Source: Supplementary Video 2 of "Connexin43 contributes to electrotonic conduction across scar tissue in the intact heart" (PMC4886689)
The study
The authors make scars in mouse hearts and, about 30 days later, test whether the non-muscle cells in the scar are electrically connected to the surrounding heart muscle, and whether the gap junction protein Cx43 matters.

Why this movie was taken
It shows one injured heart from a Cx43fsp1KO mouse (Cx43 deleted in Fsp1-expressing cells, not in heart muscle cells); a companion movie shows a control. The isolated, perfused heart is viewed on the right ventricular free wall, with contraction blocked by blebbistatin and action potentials suppressed by flecainide. A suction electrode (outer diameter 1.2 mm) on muscle about 1 mm from the scar border delivers 5 ms pulses every 10 ms. Colour reports membrane voltage from the dye di-4-ANEPPS: blue and purple, rest; red and orange, response during current injection. Single panel, one complete pulse cycle, recorded at 1000 frames per second; the movie's frame interval is not stated. No clock or scale bar; electrode and scar are not labelled.

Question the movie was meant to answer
Where on the heart surface does voltage change during a current pulse, and by how much in muscle and scar?

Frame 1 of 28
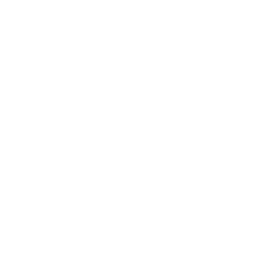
The ventricular wall here is being treated as a passive electrical cable. Heart muscle cells normally pass current to their neighbours through gap junctions, largely Cx43, and sodium channels regenerate the signal as an action potential. With flecainide suppressing those action potentials, injected current should mostly spread electrotonically, fading with distance as it leaks across membranes. A 30-day scar is typically collagen with fibroblasts, myofibroblasts and immune cells, sometimes with surviving muscle strands. If its non-muscle cells are coupled to muscle, voltage should follow the pulse into the scar; if that coupling needs their own Cx43, deleting it in Fsp1-expressing cells should weaken the spread.

At this moment most of the surface sits near rest, while di-4-ANEPPS reports a moderate, local response in two unequal patches on opposite sides of a faint ring, the larger one stronger. The ring probably marks tissue around the suction electrode, whose body may mask the membrane signal inside it, so the quiet centre need not be scar. The response drops off steeply outside the ring, as expected for passive spread. One frame cannot tell whether the membrane is starting to charge or still discharging from the previous pulse, and the scar cannot yet be located.

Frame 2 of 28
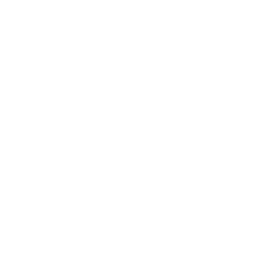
The membrane around the electrode is charging, which settles the earlier ambiguity: injected current is arriving faster than it leaks away, so the pulse is on. The di-4-ANEPPS response strengthens in both patches at once, most at the core of the larger one, and the ring between them becomes clearer. Neither peak moves. An action potential would normally sweep outward as a front, so growth in place fits muscle cells charging passively under flecainide, with gap junctions sharing some of the current between neighbours.

The response widens only slightly beyond the ring, and distant wall stays near rest, so most of the charge is probably lost across nearby membranes before it gets far. The area inside the ring also rises weakly, so it is not fully masked; poorly coupled tissue or scattered light from its bright surroundings could explain this. The unequal patches could reflect uneven electrode contact, fibre direction or scar on one side, which this frame cannot separate.

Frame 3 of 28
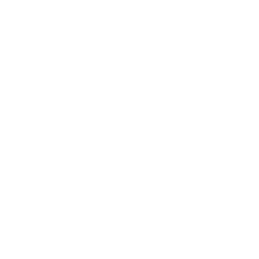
The membrane around the electrode is still charging, with no plateau yet, so current continues to arrive faster than it leaks away. The di-4-ANEPPS response climbs at the core of the larger patch and along its length, while the smaller patch gains modestly. Both peaks stay in place and no front leaves them, again fitting passive charging of muscle rather than an action potential.

The tissue inside the ring is now clearly responding, including its quietest spot. Judged by the colour scale, it gains nearly as much as the rim despite starting much lower. Scattered rim light alone should rise roughly in proportion to the rim, so some of this signal probably comes from membrane inside the ring, charged directly or through neighbours.

Outside, the response extends only slightly farther and most of the wall remains near rest. This steep boundary alone cannot show weak coupling into scar, because leak across muscle membranes would also produce it.

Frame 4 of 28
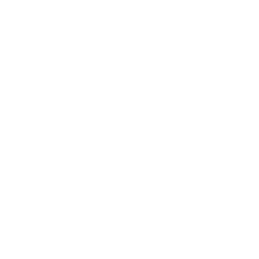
Charging has stalled at the most strongly polarised muscle while less responsive membrane catches up, so charge is evening out across the tissue. The di-4-ANEPPS peak of the larger patch slips slightly, its other end rises slightly, and the smaller patch's core barely changes. Meanwhile the quiet spot inside the ring keeps climbing and its contrast with the surroundings shrinks.

In a passive cable, membrane nearest the source approaches steady state first and more distant membrane lags, so this could be a late-pulse plateau. If the current has just stopped, the core would also fall first as charge flows to its neighbours; the dip is too small to choose between these. Because the interior rises without the rim, scattered rim light is a poorer explanation, supporting a real membrane response there.

The response creeps slightly outward, most noticeably beside the smaller patch, but distant wall stays near rest. With the scar unmarked, this modest spread cannot be assigned to muscle or scar cells.

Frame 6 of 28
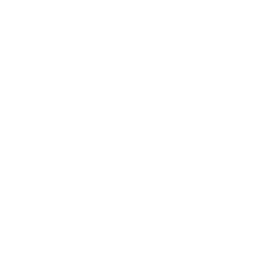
The membrane around the electrode is now discharging, so injection has probably stopped and the small dip noted earlier may have been its beginning. The di-4-ANEPPS response at the strongest core drops to under a third of its earlier level, and the smaller patch almost disappears. No front moves outward and distant wall stays near rest, so this muscle relaxes by leak and redistribution of charge without launching a propagated action potential.

The decay is uneven. The former peak ends slightly below its surroundings, while the other end of the larger patch holds its voltage longest. Inside the ring, the originally quiet side still gains a little as the cores collapse, and only then begins to fall, so it no longer stands out. That lag fits charge arriving late, perhaps through coupled neighbours, although optical filtering could also delay it. Charge sharing through gap junctions can flatten a peak, but in a uniform passive cable it would not invert it. Local differences in leak, coupling or depth, perhaps including suction damage, probably contribute. Slow decay alone does not identify scar.

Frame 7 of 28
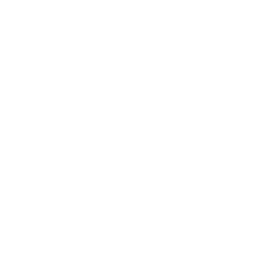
The membrane around the electrode keeps discharging, and the sites that charged most strongly empty first. The di-4-ANEPPS response at the former cores of both patches is now near resting level, each core lower than the tissue around it. What remains is a weak strip along the ring-facing side of the larger patch, joined to a fainter rim around the ring's interior. The end that held voltage longest has also dropped steeply.

Because the inversion now appears at both cores, one spot of suction damage is a less likely cause. A brief reverse current as the electrode discharges could pull the most strongly driven membrane down fastest, as could high local leak; both are guesses. Less directly driven cells would retain charge longer, partly through gap junctions.

Inside the ring the order of charging has reversed. The side that was quiet during the pulse, and filled last, now holds some of the most charge, while a small spot opposite it, which filled early, has emptied below its rim. The quiet side therefore seems to follow the current with a lag. The surrounding response fades in place and distant wall stays near rest, giving no sign of delayed spread into scar.

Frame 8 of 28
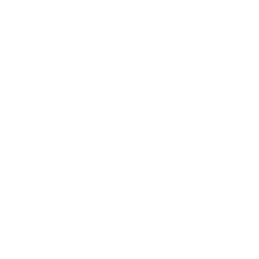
Most of the muscle is back near rest, but the two sites that charged hardest now read beyond it. The di-4-ANEPPS signal at both former cores moves past the resting end of the scale, more strongly in the larger patch. Taken literally, these membranes swing briefly opposite to their pulse response, which passive leak alone would not do; a reverse current as the polarised electrode discharges could, and would pull hardest where drive was strongest. But the map shows change from a chosen zero, not absolute voltage. If that zero was taken when the cores already carried some charge, a simple return to rest would look like an overshoot. Optical filtering could also contribute, and this frame cannot choose between these.

Charge lingers longest in a crescent along the ring's inner edge, facing the larger patch, with a faint remainder around the ring. This is the side that was quiet and filled last during the pulse, so it lags in both directions. The lower end of the larger patch has emptied. The reversal stays local, and no later response appears in the distant wall.

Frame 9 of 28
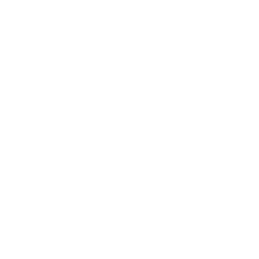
A new pulse has begun, and the membranes beside the electrode are charging again. The two former cores go from beyond rest into clear response on the di-4-ANEPPS scale, at the same sites and with the same bias: the larger patch is stronger and already stretches along its length, and a faint halo joins them around the ring. This repeatable pattern points to fixed tissue or electrode geometry. The speed of the reversal cannot be judged, because the time between these frames is not stated.

The crescent inside the ring does the opposite. It read above rest while the cores read below it, and now dips slightly past rest as they charge. If the scale's zero falls part-way through this handover, the dip could simply be the last of a slow discharge, and the cores' overshoot the level from which charging began. Brief opposite polarisation near the electrode is also possible, as occurs in heart muscle where current spreads differently inside and outside cells, and so is optical filtering. Distant wall stays near rest, so early charging remains local.

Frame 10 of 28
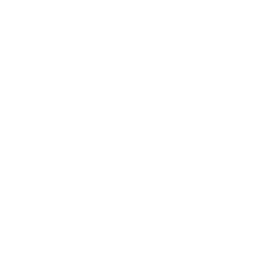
The muscle beside the electrode keeps charging, as injected current arrives faster than it leaks away. On the di-4-ANEPPS scale both cores strengthen in place, the far end of the larger patch climbs steeply toward its core, and a weak response now joins the patches around the ring. No front leaves them and distant wall stays near rest, so passive charging still fits.

Tissue inside the ring behaves unevenly. A small spot opposite the crescent is already charging weakly, while the crescent has only climbed back to about rest. Its dip was therefore brief. That could be the tail of a slow discharge now overtaken by the new pulse. It does not rule out opposite polarisation driven by the electrode: in models of heart muscle that include its resting potassium current, membrane beside a stimulating electrode is first pulled the opposite way, then that effect fades within milliseconds as charge spreads from the driven region [PMC4461281]. Optical filtering remains possible too.

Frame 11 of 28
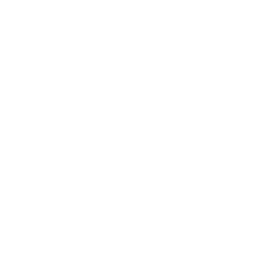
The muscle beside the electrode is still charging, with no plateau yet. On the di-4-ANEPPS scale, the larger patch's core climbs well above the rest of its length, the smaller patch gains less, and the weak response joining them strengthens around most of the ring. Both peaks stay in place, again fitting passive charging.

The crescent inside the ring has now risen just past rest but remains the least charged tissue there. This tissue emptied last and is charging last, so it probably follows the current with a lag, perhaps because it fills largely through its neighbours.

Outside, the halo widens slightly, mainly beside the larger patch. If the ring matches the 1.2 mm electrode, the strong response fades well within 1 mm, before the expected scar border. Steep decay is normal here: in a later study of mouse hearts with current injected beside a scar, voltage fell to 37% over about 0.57 mm in control uninjured muscle and 0.48 mm in control scar [PMC7018966]. Any scar response would then be small and hard to see on this scale, so quiet distant wall alone cannot demonstrate lost coupling.

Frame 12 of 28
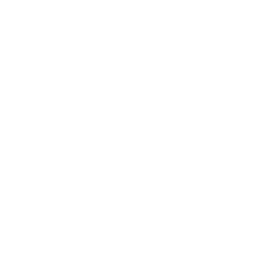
The muscle around the electrode is still charging, but the pattern has shifted: membrane that lagged behind the strongest core is now catching up. On the di-4-ANEPPS scale the larger patch's core rises again, yet its far end gains even more and narrows the gap. That fits charge passing along coupled muscle cells, or slower local charging there; both are guesses. The smaller patch gains only modestly, so it may be nearing the balance between injected and leaking current.

Tissue inside the ring rises throughout, by roughly as much as the smaller patch despite starting much lower. The crescent is now clearly past rest though still the least charged, supporting a lagging membrane response over scattered rim light alone.

Outside, the weak response broadens slightly beside both patches without a travelling front. Distant wall stays near rest, so any voltage reaching scar remains unresolved.

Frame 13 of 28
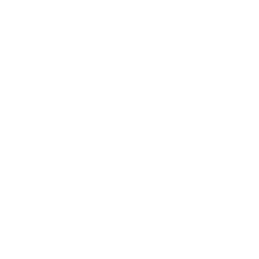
The most strongly driven muscle has stopped charging while less directly driven tissue keeps filling, so the local imbalance is evening out. On the di-4-ANEPPS scale the larger patch's core slips slightly, its far end rises again, and the smaller patch's core levels off or dips. The crescent inside the ring gains most clearly and now nearly matches its neighbours. This could be a late plateau, or the first moments after current stops, with the cores giving up charge to coupled neighbours.

Farther out, a faint rise appears in the wall on every side of the ring, only one or two per cent of the core's response. It trails the cores and is shallow, as expected for electrotonic spread, though light scattered from the bright region could add to it. It is close to the scale's resting end and cannot be assigned to muscle or scar.

The same sequence appeared in frame 4, but fine fluctuations across the wall differ between the two frames, so this is not simply a copied image and the lag of weakly driven tissue looks repeatable.

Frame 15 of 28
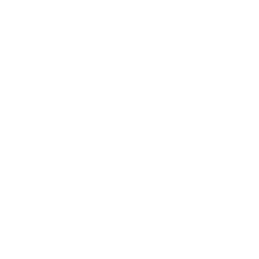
The muscle around the electrode is discharging again, so injection has probably ended and frame 13 marked its final plateau or first moments after offset. On the di-4-ANEPPS scale the larger patch's core falls fastest, so its far end becomes the strongest site even as it declines. The smaller patch drops to roughly the level of the tissue inside the ring. There, the crescent that filled last first gains slightly and ends about where it was, while the small spot that filled early sinks into a quiet centre. Charge also lingers along the larger patch's ring-facing side.

Loss therefore follows the order of charging: hardest-driven and earliest-filled sites empty first. Leak and sharing through gap junctions would contribute, but the core falling slightly below its neighbours again suggests reverse electrode current, uneven leak or an offset in the map's zero, as discussed earlier.

The faint rise in the surrounding wall recedes rather than travelling onward, so it was probably shallow electrotonic spread tied to the pulse. The close match to frame 6 shows the discharge pattern is reproducible.

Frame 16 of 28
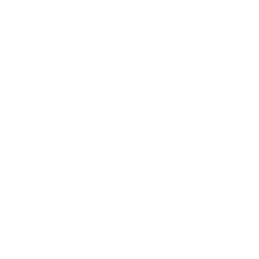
The membrane around the electrode is almost empty of charge, and the hardest-driven muscle has lost it fastest. On the di-4-ANEPPS scale both former cores drop to near rest, below the tissue around them, and the far end of the larger patch falls steeply. A weak residue lingers along that patch's ring-facing side, strongest at two spots, and curves into the ring's inner edge. Inside the ring the early-filling spot has fallen below its rim.

In coupled heart tissue, voltage close to a small source can collapse faster than the membrane's own time constant, because charge drains sideways into many neighbouring cells. That probably speeds the cores' loss, but sideways flow alone would not push them below their neighbours. Reverse electrode current is one possible addition; a map zero taken while the cores were partly charged is another.

The surrounding halo shrinks in place, with no delayed rise in distant wall. This closely repeats frame 7, so the order of emptying looks like a stable property of this tissue and electrode.

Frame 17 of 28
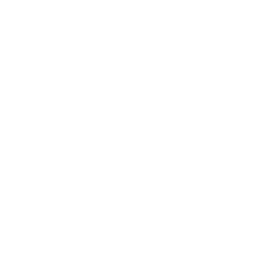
The ventricular wall has nearly finished discharging, while the two hardest-driven sites again read past rest. The di-4-ANEPPS signal reverses at both former cores, more strongly in the larger patch, although charge still lingers in the crescent just across the ring's inner edge. Freely coupled cells should quickly even out such a steep difference. Reverse electrode current could hold it briefly, or coupling could be poor across the rim, perhaps where suction compresses or damages muscle. Part of the contrast may also be apparent, if the map's zero was taken with the cores partly charged and the crescent nearly empty. All three are guesses.

The other end of the larger patch keeps at most a trace, and the halo around the ring has almost gone. No later response appears in distant wall, so nothing here reveals charge held in scar.

This state closely matches frame 8, nine frames earlier. The larger core rose through frames 9–12 and fell through frames 13–17. If each frame is 1 ms, that is one frame short of the 10 ms cycle, so one sample early in the rise may be missing; five of charging and five of discharge would then fit the stimulus. Most membrane recovers between pulses.

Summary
The ventricular wall behaves like a leaky electrical cable. Current from the suction electrode charges nearby heart muscle, some probably passes through gap junctions to neighbours, and leak keeps the response local. Flecainide suppresses action potentials, and no travelling front appeared.

Frame interval is not stated, so times are frame numbers. In frames 1–3 the di-4-ANEPPS response grew in two unequal patches on opposite sides of a ring, possibly the electrode rim. Near frame 4 the strongest core slipped while tissue inside the ring caught up. By frames 6–7 the cores were emptying fastest, and in frame 8 they read slightly beyond rest while a crescent inside the ring, the last tissue to fill, still held charge. Charging resumed at frame 9, peaked near frames 12–13, and fell through frame 17. The sequence repeats in frames 19–27. A full cycle takes ten frames, as expected for 10 ms at 1000 frames per second; the first cycle lacks one. Wall fluctuations differ between repeats, so these are not copies of one cycle.

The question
The movie answers this partly. The largest voltage changes occur beside the electrode in the two patches, stronger in the larger one; tissue inside the ring responds moderately (frames 3–4 and 12–13). The response falls steeply outside to a shallow halo, and distant wall changes by only about 1–2% of the core's response. These are positions on an uncalibrated scale, not millivolts.

The scar's response cannot be judged. Its border is unmarked, and passive decay could make even coupled scar look quiet: later work with a similar preparation found voltage falling to 37% over about 0.57 mm in control muscle and 0.48 mm in control scar [PMC7018966]. Weak distant signal fits lost Cx43 coupling but does not show it. That needs the scar outline and amplitude-against-distance traces. The companion control heart also responds mainly in patches beside the electrode, but its colours cannot be compared in absolute terms.

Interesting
First, the cores read past rest as the crescent stays charged (frames 8, 17, 27), then the crescent dips as they recharge (frames 9, 19). Between them, frames 18 and 28 are flat everywhere, and the control heart has the same flat frames and reversals. All sites reaching zero together suggests that this moment sets the map's zero; lagging tissue could then create both reversals. Reverse electrode current and brief opposite polarisation remain possible. I am confident of the pattern, not the cause, but Cx43 loss is not needed for it. Test with isolated pulses, a true resting baseline and intracellular recordings.

Second, two unequal patches dominate rather than an even ring. Two flanking patches also occur in the control, so chance suction contact is a weaker explanation. Models predict a dog-bone response lying across the fibres around a point electrode [PMC4461281]; whether that applies here is a guess. Rotate and reseat the electrode, then map fibres histologically.

Third, the halo is lopsided in all three pulses (frames 4, 13, 23): it spreads shallowly beyond the larger patch and along one flank between the patches, but ends more steeply along the opposite flank, at about half the level. Coupling, fibre direction, wall thickness or scar could differ there. I am confident of the asymmetry, and unsure what it means. Fit decay by direction, and register the map to collagen and Cx43 staining.

